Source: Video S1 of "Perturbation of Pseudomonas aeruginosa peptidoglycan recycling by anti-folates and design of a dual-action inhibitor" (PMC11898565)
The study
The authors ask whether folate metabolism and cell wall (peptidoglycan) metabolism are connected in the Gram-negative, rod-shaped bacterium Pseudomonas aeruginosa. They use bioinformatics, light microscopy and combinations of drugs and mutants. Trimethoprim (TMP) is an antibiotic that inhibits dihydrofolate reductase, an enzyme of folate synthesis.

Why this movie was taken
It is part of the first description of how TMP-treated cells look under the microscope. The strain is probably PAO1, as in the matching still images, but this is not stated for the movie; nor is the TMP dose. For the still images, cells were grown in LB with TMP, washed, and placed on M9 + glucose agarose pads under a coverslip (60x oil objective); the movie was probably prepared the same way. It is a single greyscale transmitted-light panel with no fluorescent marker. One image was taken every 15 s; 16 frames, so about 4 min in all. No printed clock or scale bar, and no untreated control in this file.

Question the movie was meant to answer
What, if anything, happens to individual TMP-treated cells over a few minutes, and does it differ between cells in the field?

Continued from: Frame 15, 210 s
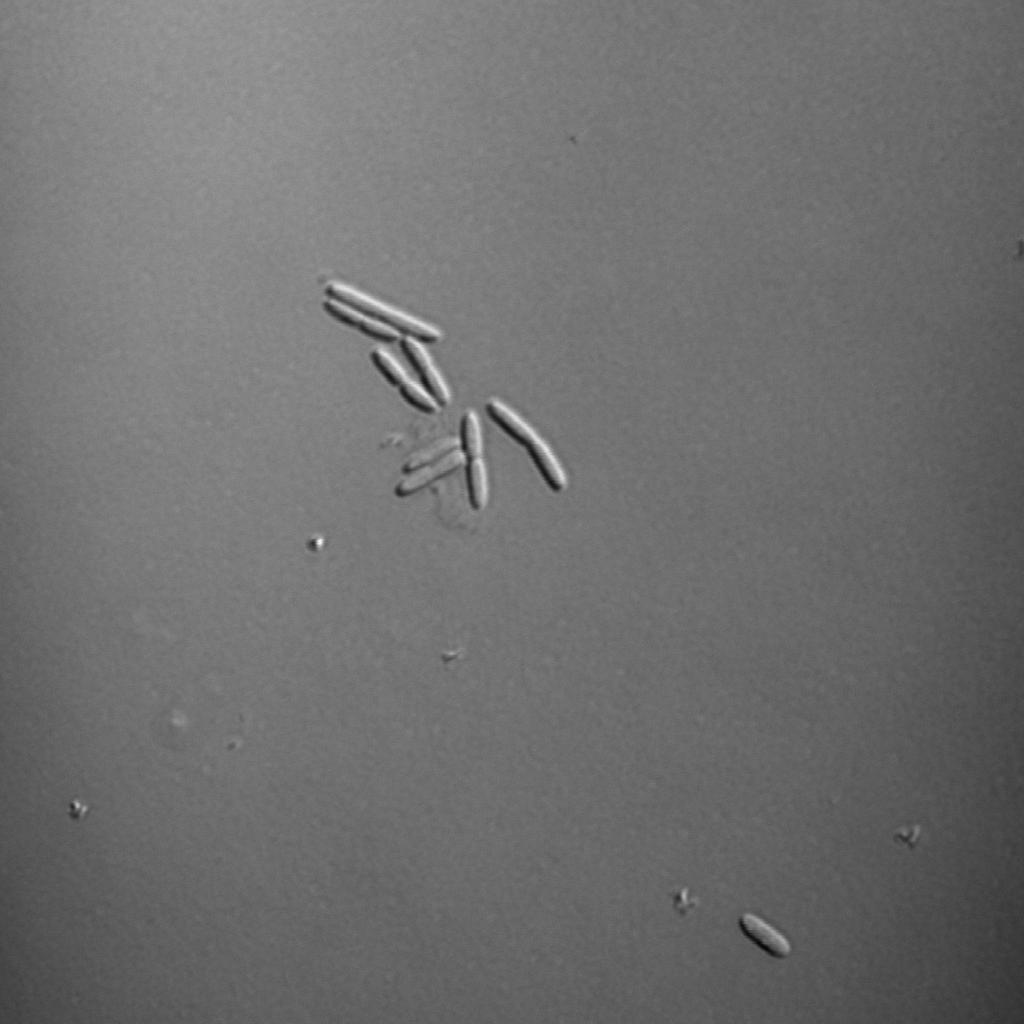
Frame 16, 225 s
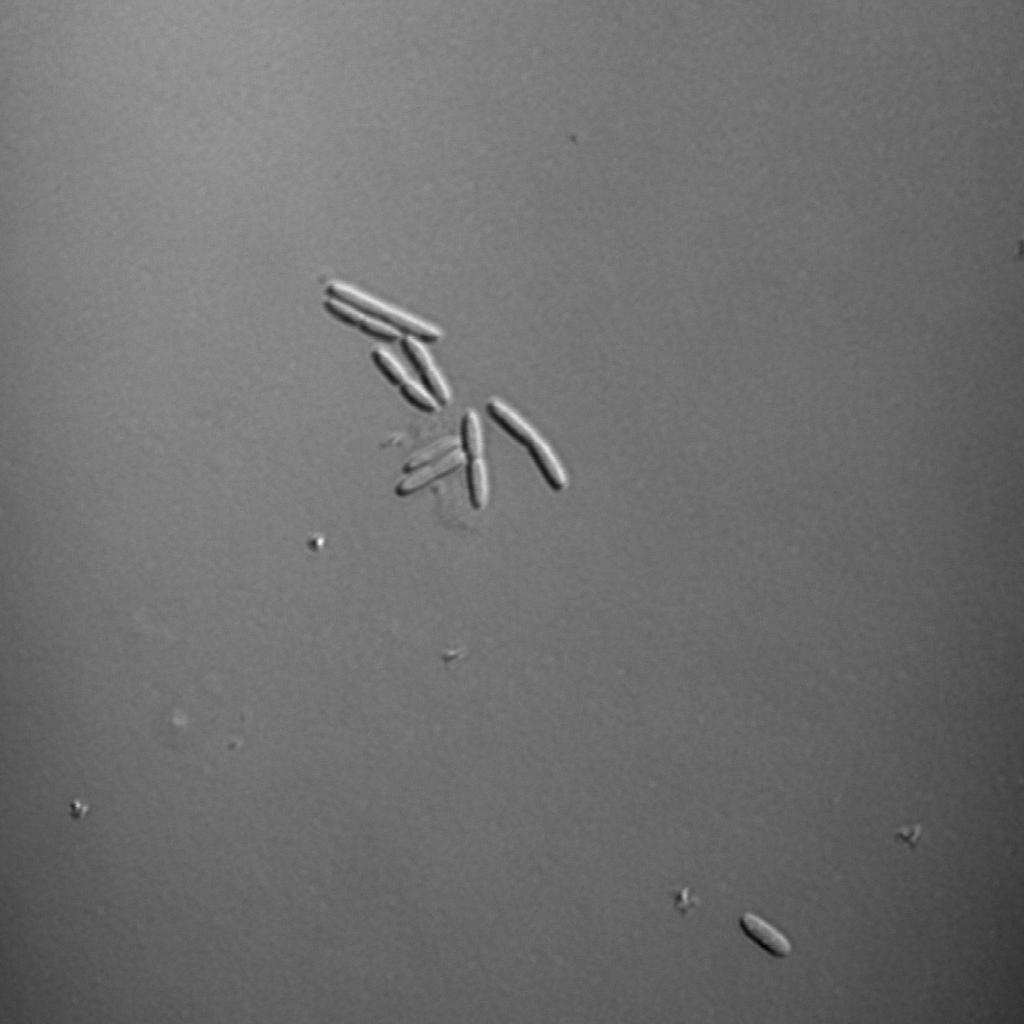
The remnant and the surviving cells are unchanged over this last interval. The burst cell's thin, curved film stays in its old footprint with no further fading, so its settling is over. The constricted neighbour keeps the straighter posture it took after the lysis and does not spring back. The nub beside the nearer pale rod is still there, so it didn't depend on the spheroid's intact membrane; it may be debris or belong to the rod.

All nine rods keep their outlines and constrictions 45 s or more after the lysis. Individual cells therefore differ: one already rounded cell persisted for at least 165 s, then lysed within 15 s, while no rod was seen converting or bursting. Probably, wall failure and membrane rupture are separate steps. The first was not filmed; in biofilms, the change from rod to round cell takes under 10 s [PMC4834629], so not catching one here may mean that it is rare rather than slow. That fits TMP weakening the envelope in some cells, but a single event without an untreated control can't establish the cause or frequency, or show whether the rods are viable.

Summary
*P. aeruginosa* keeps its rod shape because a thin peptidoglycan mesh carries turgor; without enough mesh, membrane tension rounds the cell, and its membranes must withstand osmotic load. At 0 s, nine TMP-treated cells were smooth rods, several pinched at midcell, and one was already round, about three rod widths across, so its wall had probably failed before filming. The round cell kept its shape and size through 165 s, with no measurable swelling. Between 165 and 180 s it lysed, leaving a ragged film beside two rods. Such abrupt loss fits membrane rupture and rapid escape of cytoplasm. The constricted neighbour whose pole had met it then straightened by about 4°, mostly by 195 s, as if released from its push. The film smoothed by 195 s and persisted to 225 s, and no rod rounded, bulged or burst. Wall failure and lysis thus look like separate steps, although only the second was filmed. Folate starvation may have weakened the wall by limiting its synthesis or by DNA stress that induced a lytic enzyme; the movie cannot distinguish these.

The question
Individual cells do differ: one spheroid lysed, while nine rods showed no rounding or lysis over 225 s. The movie answers this descriptive question clearly for this field. The frames from 0 to 165 s show the persistent spheroid, 180 s shows its remains, and 225 s shows the surviving rods. It answers only partly what TMP does to cells, because the rod-to-sphere conversion was not filmed, only one cell burst, and there is no untreated control. Four minutes is also too short to judge growth or division, and unchanged shape does not prove that the rods are alive. A link between folate and peptidoglycan is suggested, not demonstrated.

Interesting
1. The spheroid burst without progressive swelling, and its neighbour swung into the space it left. The spheroid may have been pressurised, with its envelope near its tension limit, so that a small push tore it. I'm confident of the abruptness and the swing, but not the mechanism; a retracting membrane could also have pulled the neighbour. Millisecond imaging with a membrane dye, with and without sucrose, would test whether osmotic load triggers rupture.

2. Debris near the two pale rods resembles the film left at 180 s. Neighbours may have lysed earlier, perhaps because related cells share damage. Confidence is low, since the debris's origin is unseen. Tracking lineages from drug addition, with stains for membrane and extracellular DNA, would test this; deleting the pyocin endolysin gene *lys*, which explosive lysis needs in biofilms [PMC4834629], would test phage-type lysis.

3. Several rods retain midcell constrictions, although folate starvation often causes filamentation. Division may continue in some cells, or septa may have stalled partway. The constrictions are clear; their activity is unknown. FtsZ imaging and fluorescent D-amino acid labelling over an hour, beside untreated cells, would distinguish these.

